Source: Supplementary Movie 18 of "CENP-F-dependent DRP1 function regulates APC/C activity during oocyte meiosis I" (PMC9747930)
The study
The authors use mouse oocytes maturing in culture to ask whether DRP1, a protein best known for mitochondrial fission, has a role in meiosis I. They remove or overexpress proteins by microinjection and follow substrates of the APC/C, the ubiquitin ligase that controls anaphase entry. APC2 is one of its subunits.

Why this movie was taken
It is one condition of a three-way comparison (control mRNA, Apc2 mRNA, Apc2 + Drp1 mRNA). This oocyte was injected with Apc2 and Drp1 mRNA together to overexpress both, plus mRNA for mCherry-securin (red). Securin is an APC/C substrate; red brightness reports how much of the tagged protein is present. Single panel, one live oocyte, red channel only; chromosomes and spindle are not labelled. Confocal microscope, x40 objective. The printed clock gives h:m after nuclear envelope breakdown (NEBD), from 00:00 to 09:48; 30 frames, so about 20 min apart on average. No scale bar is visible in the frames supplied.

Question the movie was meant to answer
How does the mCherry-securin signal behave over time after NEBD in an oocyte overexpressing both APC2 and DRP1?

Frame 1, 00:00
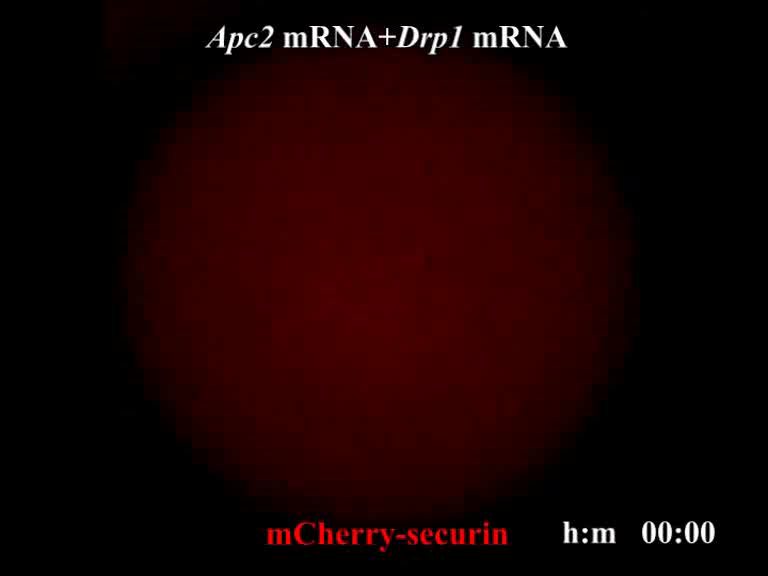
A fully grown mouse oocyte has just left its long prophase arrest, and its nuclear envelope has broken down, which sets the clock to zero. Over the next hours it normally builds a spindle, attaches paired homologous chromosomes, then separates them and expels half in a small polar body. Securin holds back that separation by binding and inhibiting separase, the protease that cuts cohesin. The spindle checkpoint restrains the APC/C until attachments are adequate; the APC/C, with its activator CDC20, then ubiquitinates securin and cyclin B1 for destruction by the proteasome.

mCherry-securin level therefore reflects a balance: translation from the injected mRNA adds protein, and APC/C-driven degradation removes it. Extra APC2 might strengthen degradation, and the question here is whether extra DRP1 alters that.

At this moment the oocyte already holds a clear pool of mCherry-securin, which was probably made while it was still arrested; in other mouse oocytes, securin from injected mRNA builds up during prophase arrest [PMC8358270]. It is spread through the cytoplasm with no distinct nuclear compartment, as expected for a soluble protein after NEBD. The gentle fading toward the cell edge is probably optical. One frame cannot separate slow synthesis from early turnover, and with chromosomes unlabelled, meiotic stage rests on the clock alone.

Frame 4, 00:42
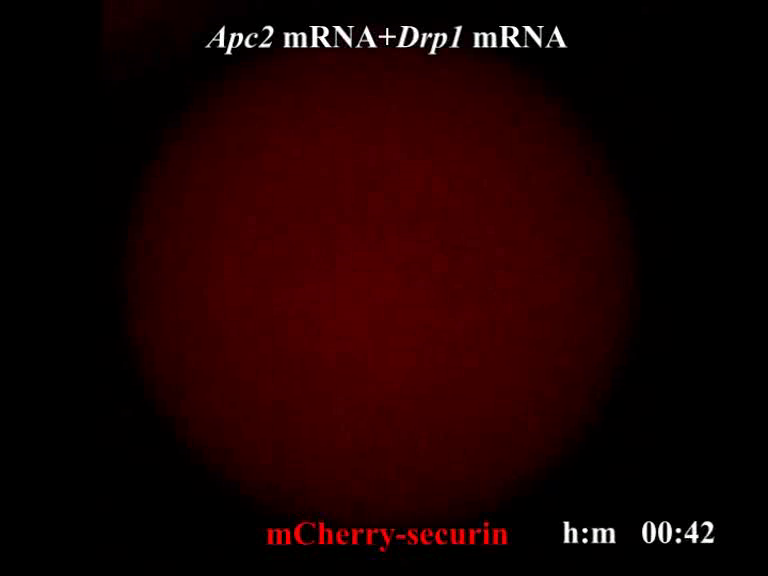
The oocyte is probably starting to accumulate mCherry-securin, with synthesis slightly outpacing destruction. The diffuse cytoplasmic signal rises a little by 00:21 and again by 00:42. The gain is small, but it goes the same way in both steps and across the whole cell, which fits ribosomes throughout the cytoplasm translating the injected mRNA and a soluble product that mixes freely. mCherry also needs time to mature before it fluoresces, so some of the new light may come from protein made earlier.

A rise does not mean the APC/C is off, only that any turnover is slower than supply. In other mouse oocyte studies, kinetochores at this stage lack stable microtubule attachments and the spindle checkpoint restrains APC/C-CDC20, so net securin gain is expected. The extra APC2 and DRP1 are therefore not causing net securin loss this early, though without the comparison oocytes their effect on the rate cannot be judged.

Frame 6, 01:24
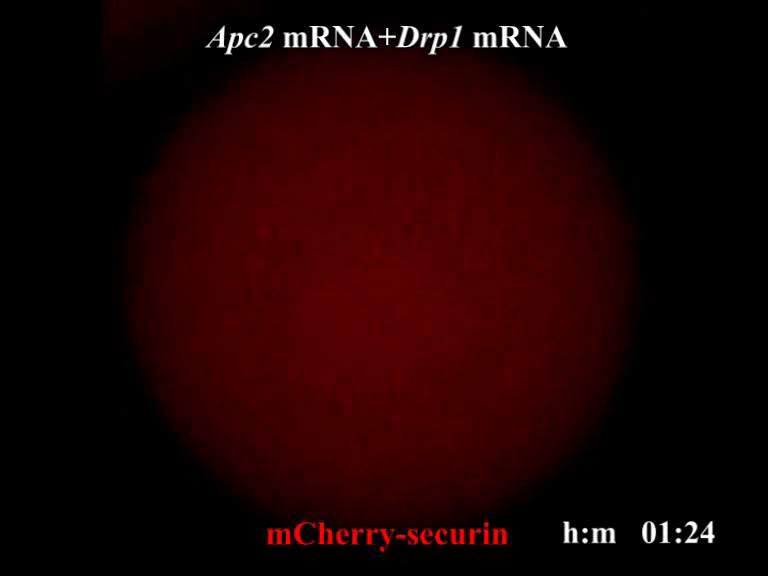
The oocyte keeps adding mCherry-securin faster than it destroys it: the cytoplasmic signal rises again by 01:03 and slightly more by 01:24. Four steps in the same direction since NEBD bring the pool about a fifth above its starting level, a sustained net accumulation rather than flicker and a nearly steady gain of roughly 15% of the starting level per hour. That is a net rate, so it does not give synthesis or destruction separately. All sides of the cell gain equally, with no local depletion to suggest where any degradation is happening.

The injected transcript is probably still being translated while APC/C-CDC20 remains largely restrained. In other mouse oocytes, microtubules are only beginning to organise into a spindle around the chromosomes at this age. APC2 is one part of a multi-subunit ligase, so extra copies need not raise activity if other subunits or CDC20 are limiting or inhibited. The continued rise fits that view, but does not separate it from an effect of DRP1.

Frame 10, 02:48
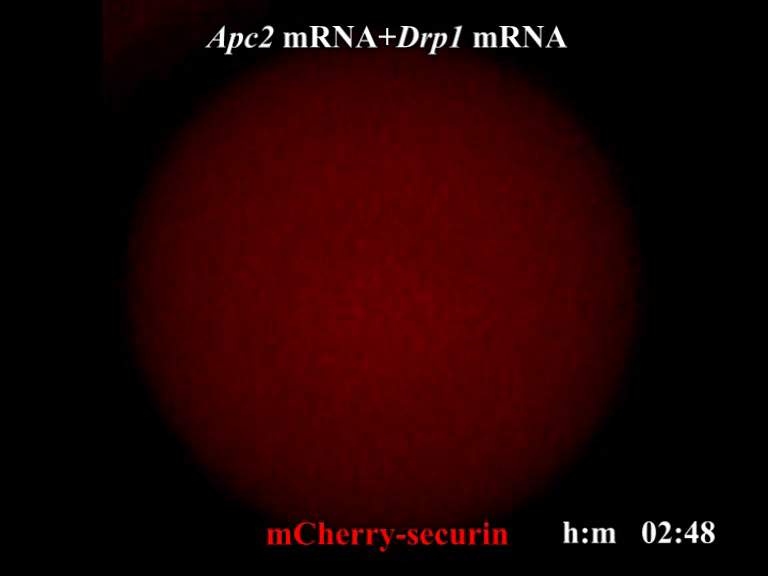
The oocyte is still in clear net securin accumulation nearly three hours after NEBD, with supply continuing to exceed destruction. Cytoplasmic mCherry-securin gains about a further 12% by 02:48, upward at every new image; the unchanged level at 01:45 is no pause, because that frame repeats the previous image under a new clock. The whole cell brightens together. A patch near the centre is only a few per cent brighter than its surroundings. That could be securin on a forming spindle, as reported for other mouse oocytes [PMC8358270], or simply cell thickness and focus, and without a spindle label it stays a guess.

In other mouse oocytes, this is prometaphase: microtubules are sorting into a bipolar array, and many kinetochores still lack stable attachments, so checkpoint complexes keep much of the CDC20 from activating the APC/C. That restraint probably persists here, and extra APC2 would not by itself remove it. A larger securin pool should keep separase inhibited, but some turnover could be hidden beneath translation. DRP1's contribution remains untested until net loss begins or the other conditions are compared.

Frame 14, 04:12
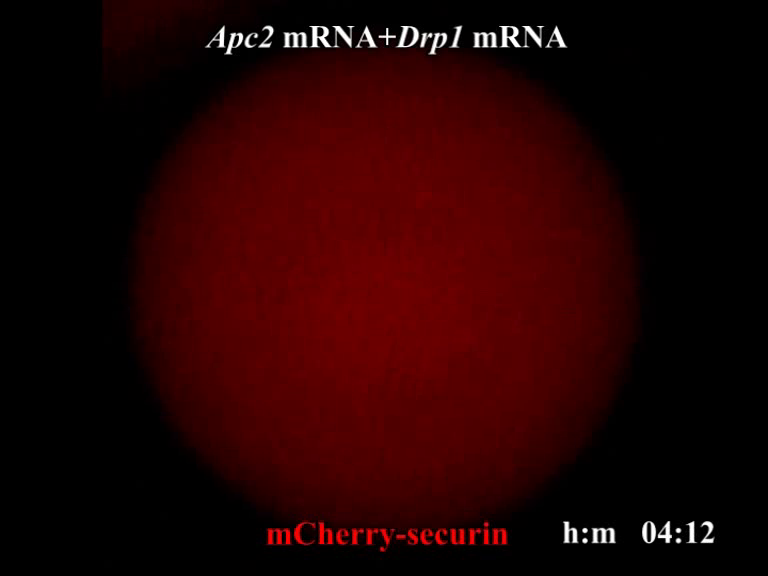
The oocyte is still building its securin pool four hours after NEBD, with no sign of net loss. Cytoplasmic mCherry-securin gains about 10% between 02:48 and 04:12, less than in an equal time after NEBD but steadily upward on all sides of the cell. The faint central excess persists, and the cell stays round, with no sign of polar body formation.

In other mouse oocytes, the spindle is usually bipolar by now and attachments are stabilising, so checkpoint signalling weakens and APC/C-CDC20 starts to be released, with securin falling over the following hours. If that release has begun here, the degradation it drives is not yet enough to overcome translation. The slower gain could mean turnover is starting to offset synthesis, but slower translation or photobleaching would look the same. The securin pool probably still keeps separase inhibited. The informative event will be when, and how steeply, this level turns downward.

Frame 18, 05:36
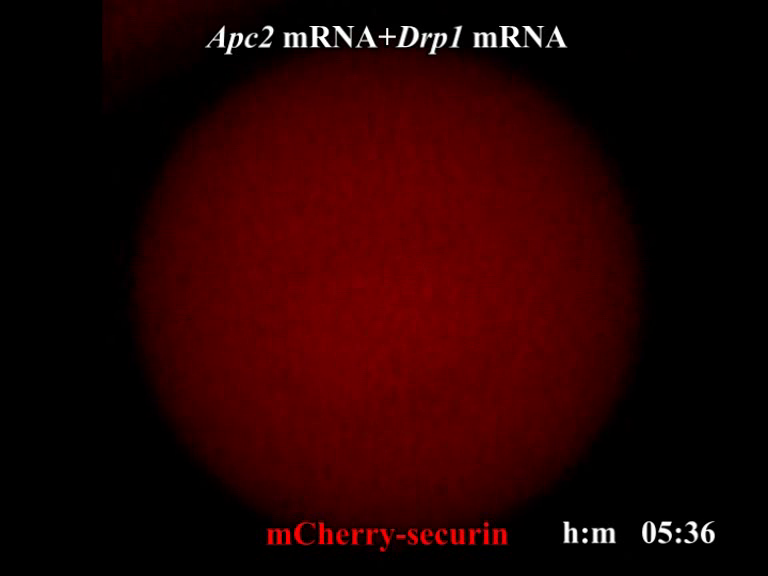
The oocyte finishes filling its securin pool and approaches a plateau: supply still exceeds loss until about 04:54, then the two come close to balance, with no net destruction by 05:36. Cytoplasmic mCherry-securin gains about 5% between 04:12 and 04:54, but only about 1% more by 05:36. Its broad distribution does not change, and the cell is round with no polar body.

A steady level need not mean a quiet system. Continued translation could be balanced by rising APC/C-driven turnover, or both could be low, with the injected mRNA running down and the APC/C still restrained; photobleaching could also mask a small gain. In other mouse oocytes, securin proteolysis becomes obvious around six to seven hours after nuclear breakdown [PMC8358270], ahead of polar body extrusion. The absence of a fall is therefore not yet a delay, nor evidence that DRP1 opposes APC2. The pool probably still keeps separase inhibited. The next few hours should be more telling.

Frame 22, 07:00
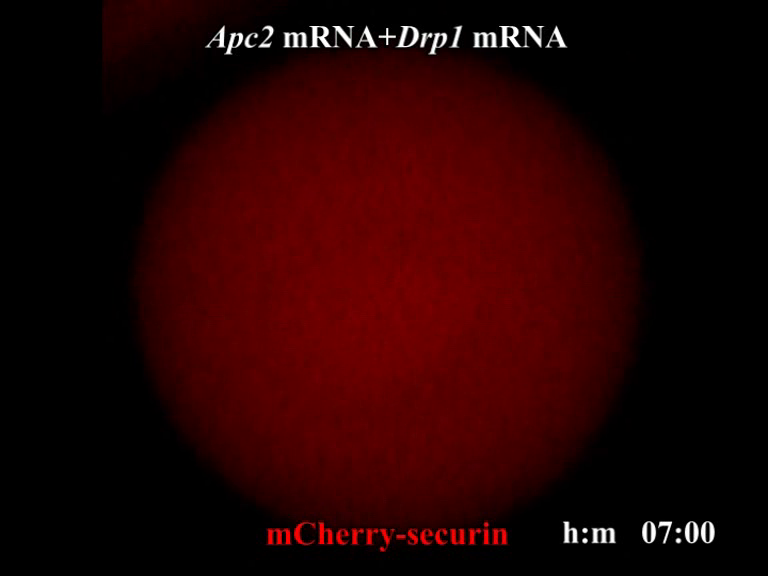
The oocyte reaches its highest securin level at about 05:57-06:18, and supply has probably just begun to fall behind destruction. mCherry-securin is about 2% dimmer at 06:39 than at that peak, on all sides of the cell. The 07:00 frame repeats the 06:39 image, so it cannot confirm the dip, and the turn remains tentative. The cell remains round, with no polar body.

A turn at this time is not late. Other mouse oocytes begin securin proteolysis six to seven hours after nuclear breakdown [PMC8358270], and the control oocyte filmed for comparison is still near its maximum at 07:00. The Apc2-only oocyte has by now lost over 40% of its peak signal. Extra DRP1 limiting what the extra APC2 can do would explain the gap, though one cell of each kind cannot settle it. Continued checkpoint signalling or replacement from the injected mRNA could also keep this pool high. Separase is probably still inhibited.

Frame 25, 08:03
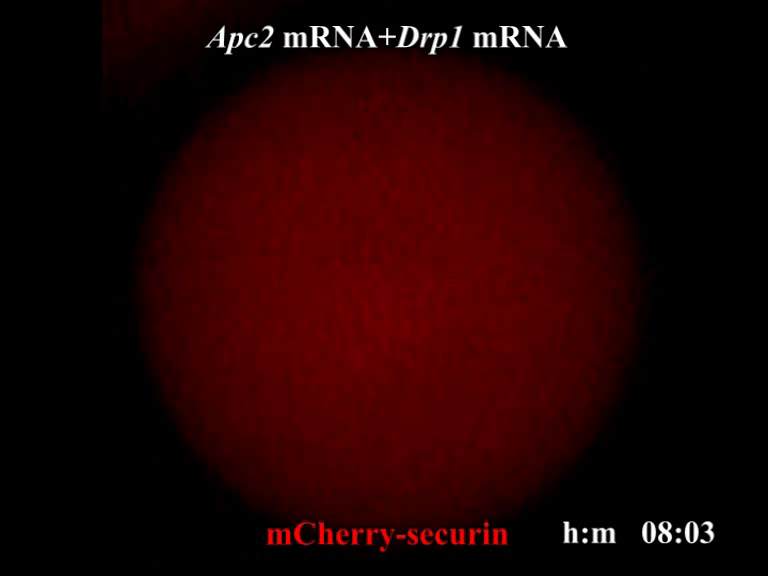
The oocyte has moved from plateau into net securin loss, with destruction now clearly exceeding supply. Cytoplasmic mCherry-securin falls at each image after 07:00, by about 2%, 4% and 5%, so by 08:03 it is about 11% lower and the decline is gathering pace. The loss is similar on all sides of the cell, which fits a soluble protein being ubiquitinated and degraded by proteasomes while it mixes freely.

The likely driver is APC/C-CDC20 gaining activity, perhaps helped by waning translation. In other mouse oocytes, securin destruction begins in late prometaphase, while checkpoint proteins are still on kinetochores [PMC8280194], so this fall need not mean the checkpoint is satisfied. The neighbouring oocyte at the edge of the field also looks fainter, so bleaching or a focus or illumination change could contribute.

Most of the pool remains and the cell is still round, with no polar body. The control oocyte filmed for comparison is only just leaving its peak now, whereas the Apc2-only oocyte is already down to about a quarter of its own. Loss here is therefore not late relative to that control, but far shallower than with extra APC2 alone, which would fit DRP1 limiting APC/C output.

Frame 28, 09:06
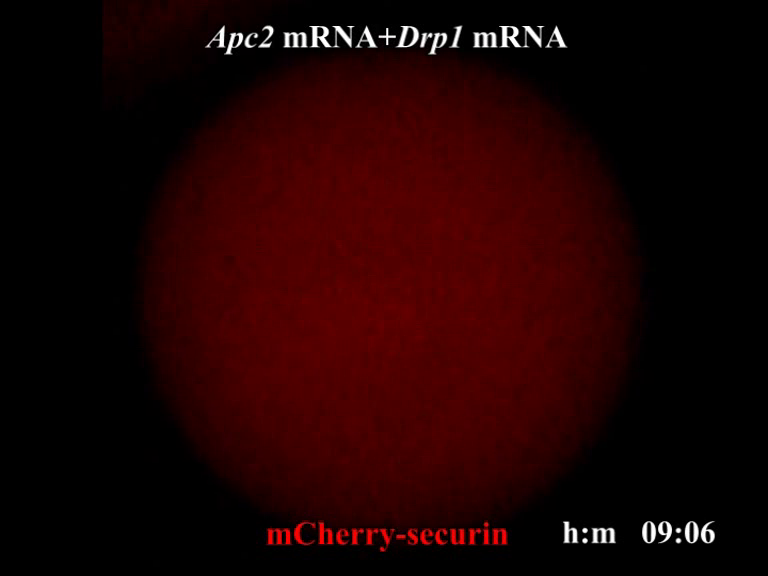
The oocyte continues to lose securin at a steady or slightly increasing pace, with destruction exceeding supply, though much less sharply than the rapid destruction that can precede anaphase. Cytoplasmic mCherry-securin is about 10% lower at 09:06 than at 08:03. The fall seems to pause at 08:45 only because that frame repeats the previous image, and the next new image is about 7% dimmer. All sides of the cell dim by similar amounts, as expected for a soluble protein that mixes within minutes. A weak, elongated central excess is still just visible; it could be securin on the spindle, but no spindle label confirms that.

In other mouse oocytes, full release of APC/C-CDC20 removes most securin within a few hours. Here most of the peak pool persists past nine hours, so net APC/C output towards securin is probably limited despite the extra APC2. DRP1 opposing APC2 would explain that, but so would persistent checkpoint signalling or continued translation. The neighbouring oocyte also fades, which could be its own degradation or a shared imaging change. The cell remains round with no polar body in this plane, consistent with separase still being held in check.

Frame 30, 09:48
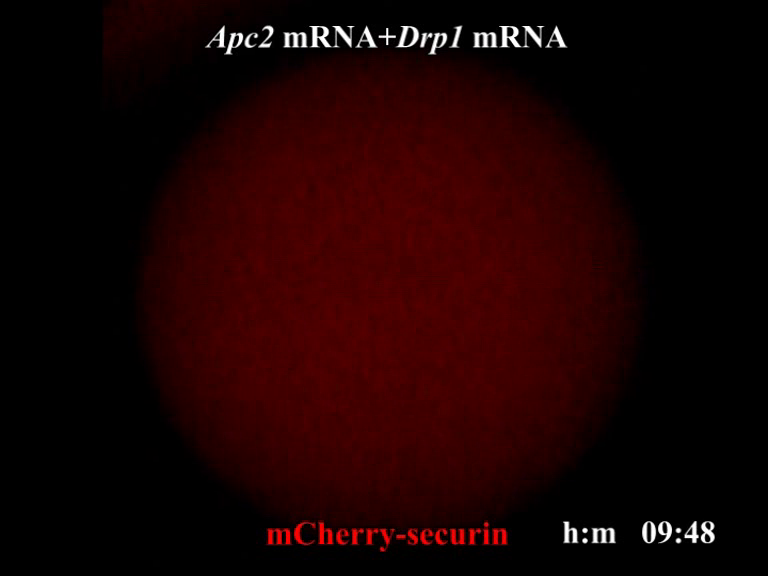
The oocyte is still losing securin as the recording ends, and destruction keeps outpacing supply. Cytoplasmic mCherry-securin falls 6-7% by 09:27 and again by 09:48, leaving about two-thirds of its peak. The faint central excess disappears over the same interval. If it was spindle-bound securin, this would match the faster loss reported on spindles in other mouse oocytes [PMC8358270], but a spindle moving out of the focal plane would look similar.

The neighbouring oocyte also fades, by about half as much, so a shared imaging change could contribute. Bleaching alone is unlikely: the Apc2-only oocyte filmed for comparison keeps a flat residual signal over these last images.

APC/C-CDC20 is probably gaining activity while translation of the injected mRNA wanes. A substantial pool still remains, and the cell is round with no visible polar body, so separase is probably still inhibited.

Over the whole movie, securin accumulates, peaks near six hours, then declines gradually and partially. The control oocyte peaks later but falls steeply to about half its peak by 09:48, and the Apc2-only oocyte collapses to about a quarter by 08:03. The shallow decline here would fit DRP1 limiting APC/C output despite extra APC2, but lingering checkpoint signalling or continued translation could also explain it.

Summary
In a maturing mouse oocyte, securin inhibits separase until the APC/C marks it for destruction; the spindle checkpoint restrains this while chromosomes attach, though in mouse oocytes some securin is destroyed before the checkpoint is fully off [PMC8280194]. mCherry-securin reports the balance between translation of injected mRNA and loss.

At NEBD (00:00) this oocyte already held about 62% of its later maximum. It accumulated securin steadily to about 04:54, then stayed near a plateau that peaked at about 05:57-06:18. Net loss was hinted at by 06:39, clear by 07:42, and continued to 09:48. By then about two-thirds of the peak remained: the signal had fallen below its 01:24 level, and over 80% of the gain since NEBD was gone.

Securin stayed mostly diffuse, with only a faint central excess that vanished after 09:06, and the cell stayed round with no polar body in this plane. APC/C-CDC20 activation probably drove the fall, but waning translation and some bleaching may have contributed. Separase probably stayed inhibited.

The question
In this oocyte, mCherry-securin rises, plateaus, then falls gradually and incompletely. The frames at 00:00, 02:48 and 05:36 show the rise, and those at 06:18, 08:03 and 09:48 show the fall. The movie answers the descriptive question clearly, apart from the exact start of decline, which a repeated image at 07:00 leaves uncertain by about 20 minutes.

What the pattern means depends on comparison. The companion control oocyte peaks later, near 07:42, then drops to about half its peak by 09:48. The Apc2-only oocyte peaks near 04:54 and collapses to about a quarter by 08:03. With both mRNAs, loss starts between these two but is shallower than either. In a separate pair of movies, a Drp1-only oocyte also keeps more securin than its control. This fits DRP1 limiting the APC/C and blunting extra APC2, but checkpoint signalling, translation and expression level differ between cells and are not measured. One oocyte per condition is illustrative; measured intensities from several cells are needed. Anaphase cannot be judged because chromosomes are unlabelled.

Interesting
First, securin falls without a visible polar body. Residual securin or cyclin B1-CDK1 may keep separase inhibited, since either alone suffices in meiosis I [PMC12017502]. However, the control and Apc2-only oocytes also show no polar body in plane, so its absence says little. Longer z-stack imaging with labelled chromosomes and a separase sensor would test it.

Second, the neighbouring oocyte, seen only at its edge, brightens to about 06:18 and then fades roughly in parallel. This could reflect shared meiotic timing, or shared illumination, focus or bleaching. The Apc2-only oocyte holds a flat residual signal from 08:03 to 09:48, which argues against strong bleaching if the settings match. Confidence is moderate, and the neighbour's treatment is unknown. Co-injecting a stable fluorescent protein would separate these.

Third, the faint central excess may be securin on the spindle, which other work reports together with faster loss there [PMC8358270]. This is a guess, because it is only a few per cent and could reflect thickness or focus. A spindle label would test it.

Fourth, the plateau may hide active turnover. Cycloheximide would reveal degradation during it; MG132 or destruction-motif-mutant securin should abolish the late fall if the proteasome or APC/C, respectively, drives it.

